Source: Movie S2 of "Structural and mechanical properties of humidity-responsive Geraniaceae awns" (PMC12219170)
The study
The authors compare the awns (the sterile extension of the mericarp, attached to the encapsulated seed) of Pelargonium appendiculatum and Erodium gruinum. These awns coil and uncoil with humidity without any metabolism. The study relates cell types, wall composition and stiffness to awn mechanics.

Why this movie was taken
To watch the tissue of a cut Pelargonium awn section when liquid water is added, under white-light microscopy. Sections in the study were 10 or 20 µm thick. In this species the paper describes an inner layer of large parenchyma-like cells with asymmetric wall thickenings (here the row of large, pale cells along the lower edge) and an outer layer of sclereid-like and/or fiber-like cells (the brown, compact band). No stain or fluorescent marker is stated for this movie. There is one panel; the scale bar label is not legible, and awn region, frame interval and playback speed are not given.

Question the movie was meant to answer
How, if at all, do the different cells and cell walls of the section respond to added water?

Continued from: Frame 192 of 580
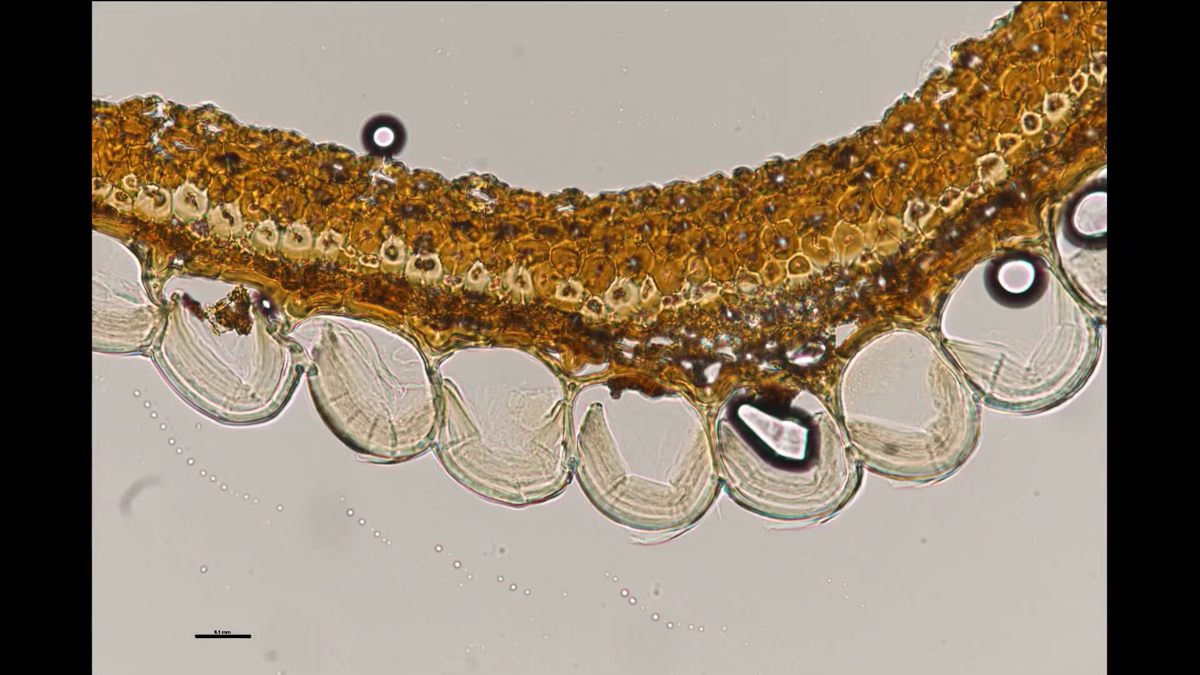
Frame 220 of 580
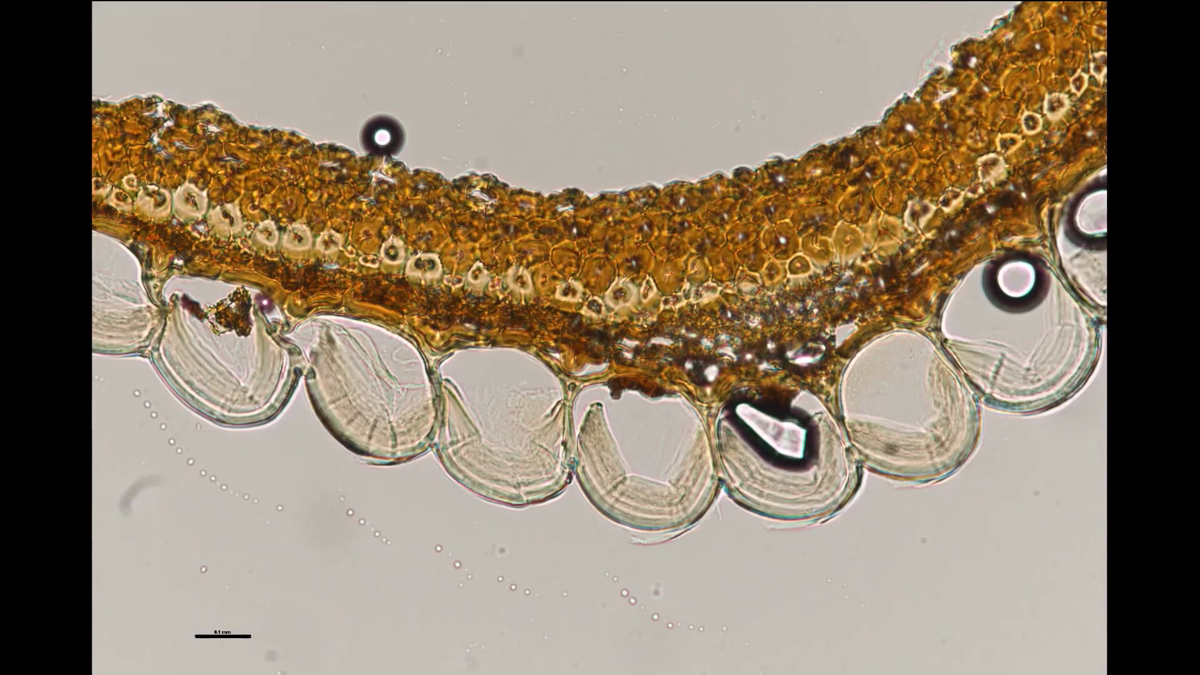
The awn's wetted cells are almost at rest, with the dead walls probably close to equilibrium with the water. The free face of the cell holding brown fragments and that of its inward neighbour each creep outward by only about 1-2% of a cell width. The cups of the middle and rounded cells thicken by only about 1%, and the flank cup's outer arm by about 2%. All are less than in the previous interval of equal length, so swelling slows together along the row. The curve of the sclereid- or fiber-like layer does not change, but its lumina keep filling: their dark area falls by about another third.

Surface tension is also reshaping the remaining air. The small pocket wedged beside the brown fragments contracts from an elongated shape into a compact, rounded bubble, and it persists. The bubble on the outer surface shrinks slightly, as expected if its gas is dissolving, whereas the one in the end cell looks about a tenth wider. Gas could be passing between bubbles, but both rims blur as focus drifts, so the widening is uncertain. In the angular pocket the bright core narrows a little further.

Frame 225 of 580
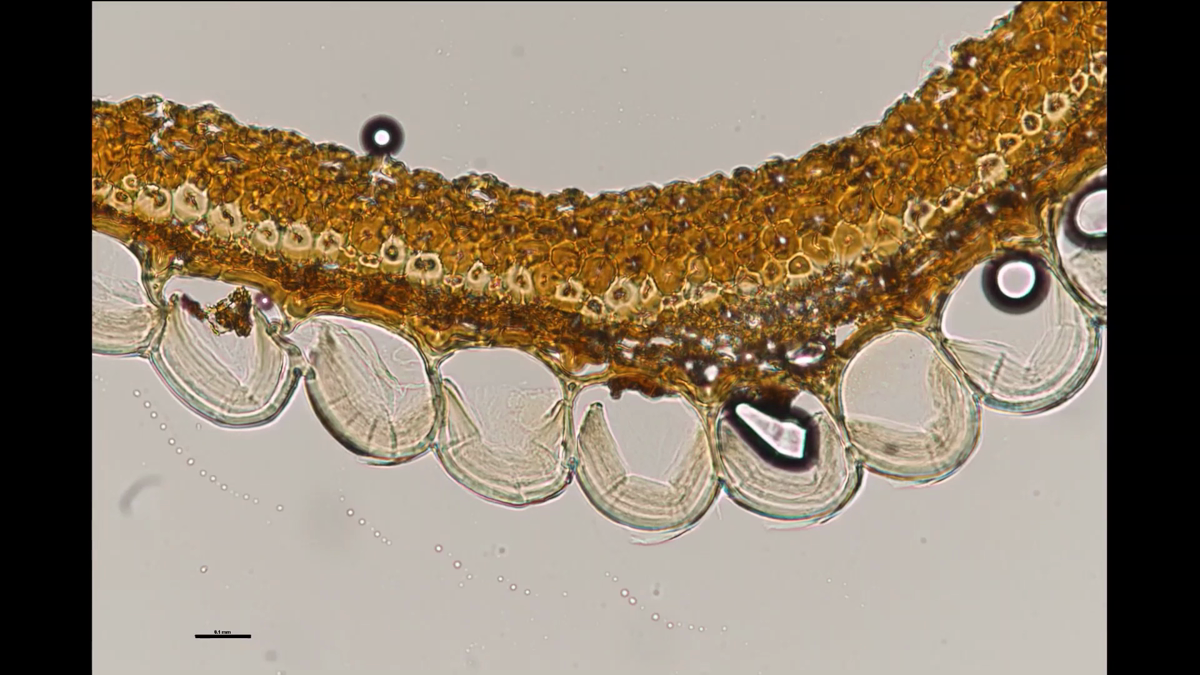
The awn section does not visibly change over these five frames. The cell holding brown fragments and its neighbours keep their outlines, the layered cups keep their depth, and the sclereid- or fiber-like layer keeps its curve. At the rate of the previous interval, the flank would creep by only a few tenths of a percent of a cell width in this time, too little to see, so this stillness fits walls close to equilibrium with the water but does not show that they have reached it.

The trapped air is equally steady: the rounded bubbles keep their diameter, the angular pocket stays pinned in its cup, and the small bubble beside the fragments persists. Gas loss into the water is therefore also too slow to see over this stretch. Several lumina in the brown layer remain dark, perhaps because they still hold air, though pigment or overlapping walls could also darken them.

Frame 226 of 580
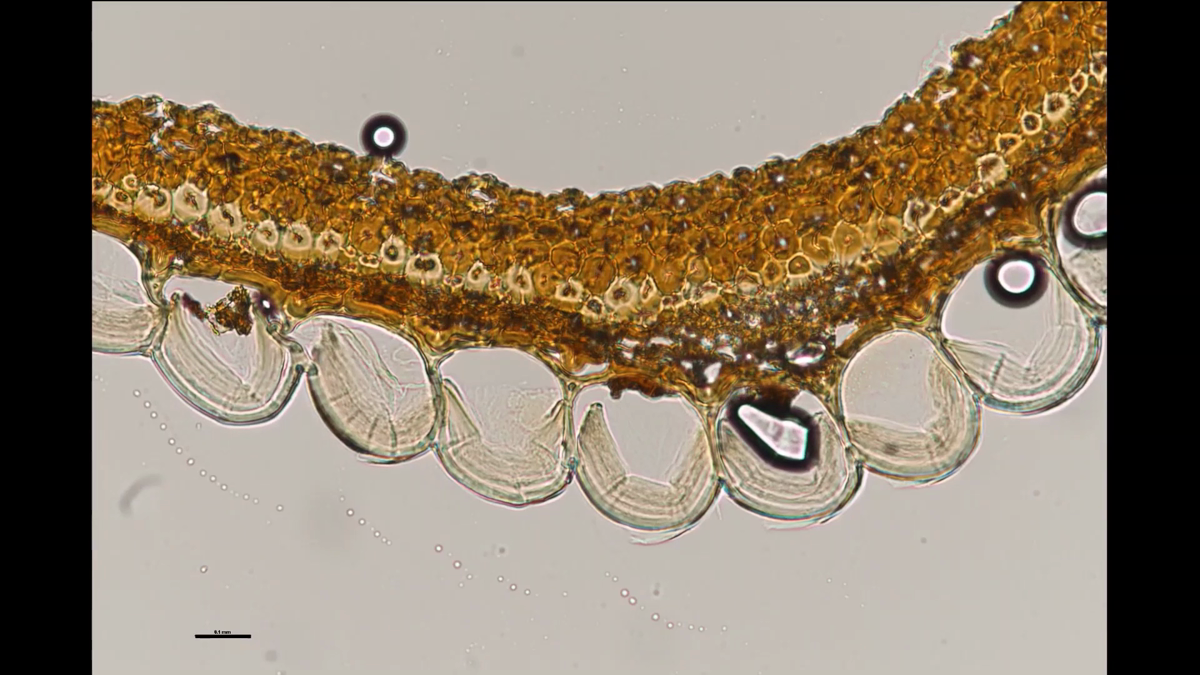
The awn section returns in a single step to an earlier wetted state, because the movie repeats footage already seen, not because the walls have begun to dry. All cells, bubbles and lumina are back where they were about 33 frames earlier. The free faces of the cell holding brown fragments and of its inward neighbour sit about 2% of a cell width closer to the brown layer, undoing part of the slow creep, and the middle cup is slightly thinner again. The small bubble beside the fragments is elongated and dark-rimmed, the outer-surface bubble is about 7% wider, and the angular pocket's bright core is broader. No single physical process would reverse swelling, bubble rounding and gas loss together so abruptly.

The brown layer's curve matches in both states. Several sclereid- or fiber-like cells are darker again, so those lumina had been slowly filling with water in the stretch now undone, though focus also differs. Movement that follows from here may therefore repeat the same response and should not count as a second wetting.

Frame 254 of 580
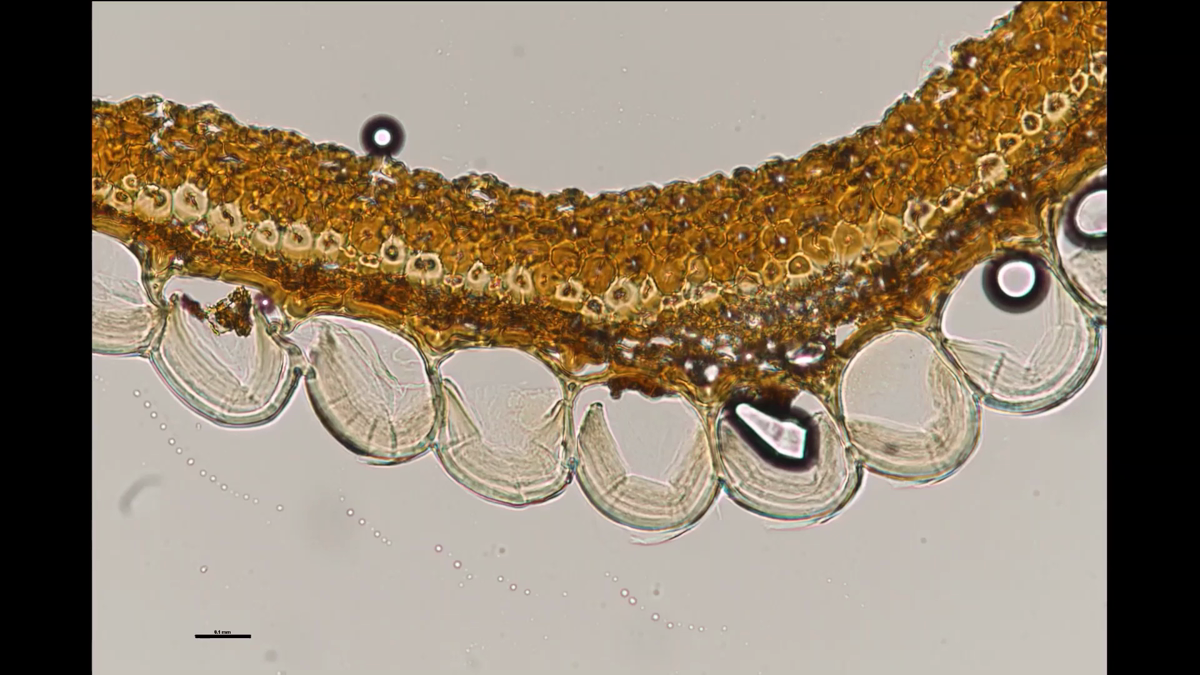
The awn's wetted cells again creep toward rest while the trapped air rounds up and slowly dissolves, in the same steps and at the same pace as before, so this is the same response shown twice. The free faces of the cell holding brown fragments and its inward neighbour drift about 1-2% of a cell width away from the brown layer. The cups of the middle cell and of the flank cell's outer arm gain about 2% in thickness, as in the first showing. This adds no independent test of swelling.

Seen again, the small pocket beside the fragments contracts gradually, losing its dark, elongated lower end through the whole stretch until a rounded bubble is left, while the outer-surface bubble shrinks by about 4% in diameter. Both are slow, so gas loss into the water, limited by diffusion, probably sets the pace of rounding as well. A few sclereid- or fiber-like cells lose their dark centres, perhaps as water fills their lumina, but the layer keeps its curve.

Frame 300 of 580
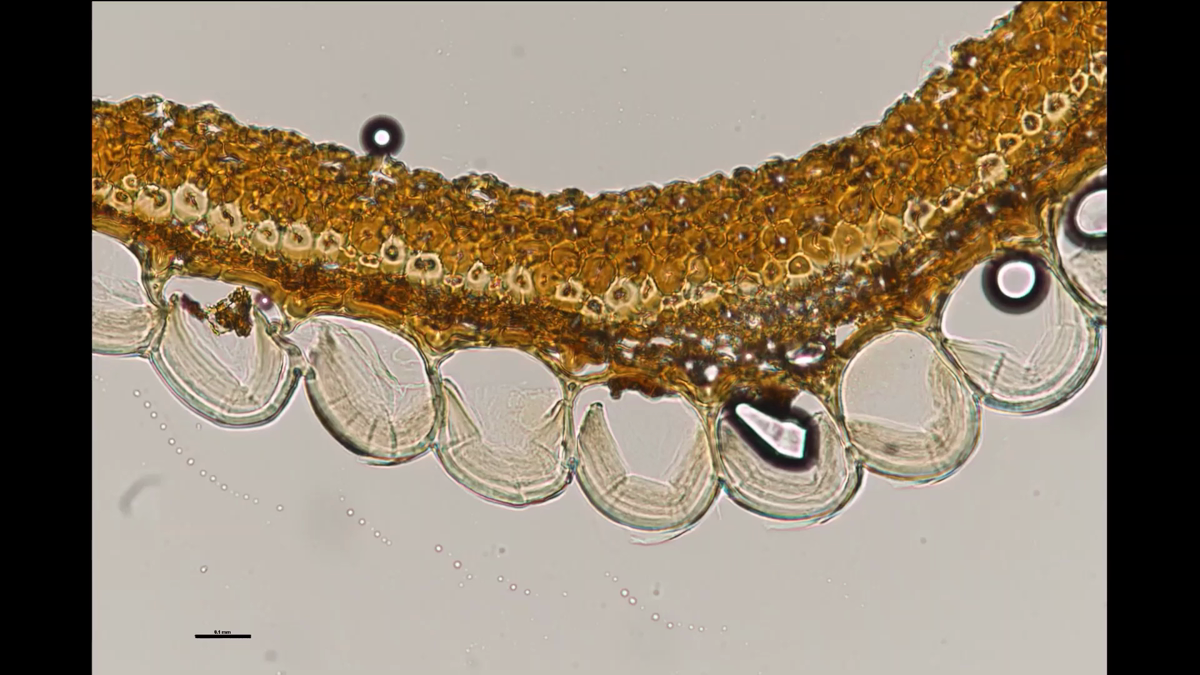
The awn section shows nothing new. Over the first few frames the free faces of the cell holding brown fragments and its inward neighbour move by about 0.3% of a cell width, completing the repeated footage up to the most settled state already seen. After that nothing moves at all: walls, cups, bubbles and lumina stay fixed together, and even frame-to-frame flicker almost disappears, so the picture is probably held.

This stillness therefore cannot show that the dead walls reached equilibrium with the water. The evidence for that remains the slowing of swelling in the live footage, whose last state still had a very slow creep. In that state the cups are thick, the gap beside the middle cup is open near the brown layer, and the brown layer keeps its curve. This does not rule out a role for that layer in coiling: in what is probably a cross-section, swelling or shortening along the awn would be hard to see.

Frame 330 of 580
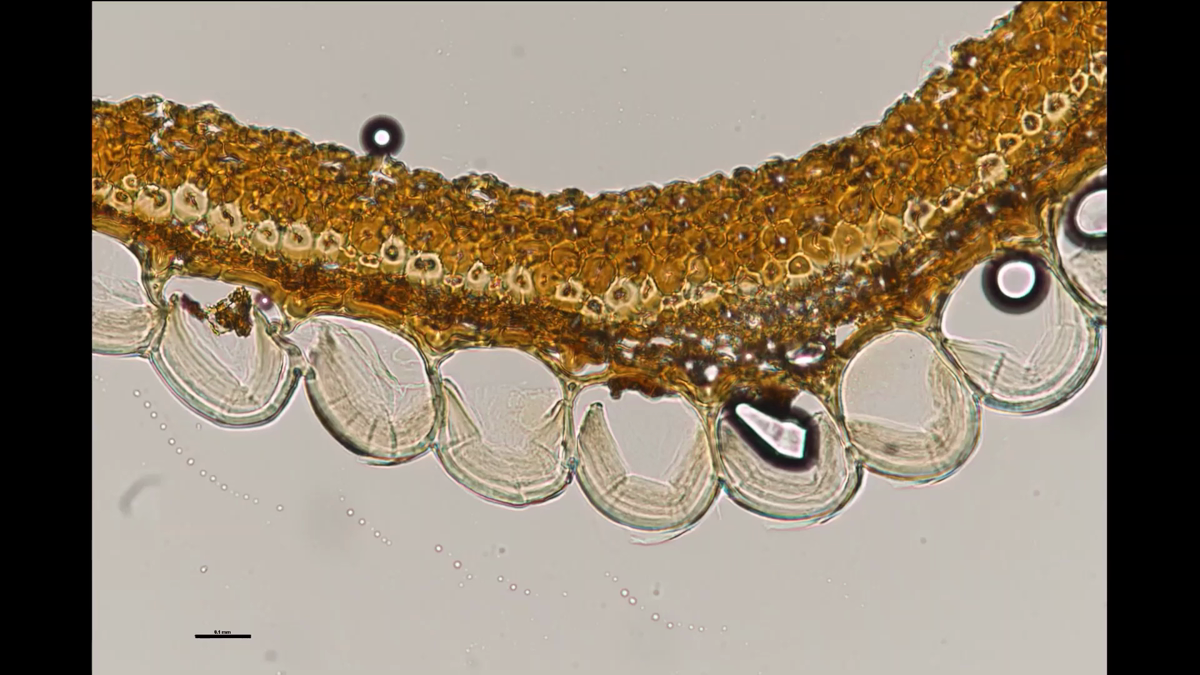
The wetted awn section does not change over these 30 frames, and nothing else in the picture does either. Cell outlines, layered cups, the sclereid- or fiber-like layer and every bubble stay exactly in place, without even the small flicker seen while the walls were swelling. This is almost certainly a held picture, so it says nothing about whether the dead walls have stopped swelling or the trapped air has stopped dissolving.

The state it shows is the most swollen one recorded. In general, a wall stops taking up water when the stretch of its cellulose network balances the matrix's tendency to swell, and with no metabolism it should then keep its shape while the water around it stays the same. That is a reasonable expectation here, but not something this stretch tests.

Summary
The Pelargonium awn is dead tissue. Water enters the matrix between cellulose fibrils, and unequal wall swelling is known to drive coiling and uncoiling. From frame 106 to 136 the dry section stayed still, partly perhaps as a held picture, with air darkening its walls and lumina. By frame 137 water had arrived: the brown layer cleared to show single thick-walled cells, and the inner cells' creased cups became broad, layered crescents around angular lumina. Swelling then continued and slowed. Between 137 and 220 the middle cup thickened by about a fifth and that of a rounded cell by about a quarter, almost wholly inward, while the flank cells also pushed outward. Air moved from the brown layer into an outer bubble at 138, and the layer's dark lumina went on filling through 220. Frame 226 cuts back to the state of about frame 193; the repeat ends near 260, and the rest of the file is a held picture. The response is therefore recorded only from 137 to 225, with its end not quite reached.

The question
The movie answers this well for the cross-section. The inner cells respond most: their asymmetric cups broaden at wetting, then keep thickening for many frames, and on one flank whole cells change shape. The sclereid- or fiber-like layer clears as water replaces air but keeps its curve and swells little. This fits an earlier study of the same species, which measured a softer inner layer (0.78 against 1.48 GPa) with asymmetrically placed cellulose against a lignin-rich outer one, and modelled the inner layer as the more expansive, using values from pinecones (PMC10037692). Limits remain. Optical clearing exaggerates the first step, a slow focus change affects bubble rims, drying or cutting strain may add to the flank movement, and the unknown playback speed prevents timing. A thin section also cannot show length changes along the awn, so coiling itself is untested.

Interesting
1. In the middle cup, most of the thickening after wetting lies in the innermost layer: the lumen edge moves inward while deeper layer lines and the free face hardly shift (137-220). This layer may be richer in swelling matrix, or the outer layers may be restrained. Lumina are angular and short lines cross the layers from 137 on, perhaps creases of a wall forced inward. I am confident of the movement, unsure of its cause. Polarised light and layer-by-layer strain tracking during humidity steps could test this.

2. A row of paler cells runs within the brown layer, clear once wet (137 onward). They may contain less phenolic material or lignin and form a mechanically distinct layer. I am confident of the row, unsure of its chemistry. Phloroglucinol staining, Raman mapping and nanoindentation of this row could test it.

3. All well-resolved cups thicken, but only the flank cells move outward, while middle cells keep nearly fixed outlines (138-220). Cup design or attachment may vary across the awn, or cutting and drying may have left the flank cells collapsed, so that swelling reopens them. I favour the second slightly. Repeated wet-dry cycles on serial sections would help: true swelling should reverse, whereas cutting strain should largely disappear after the first cycle.

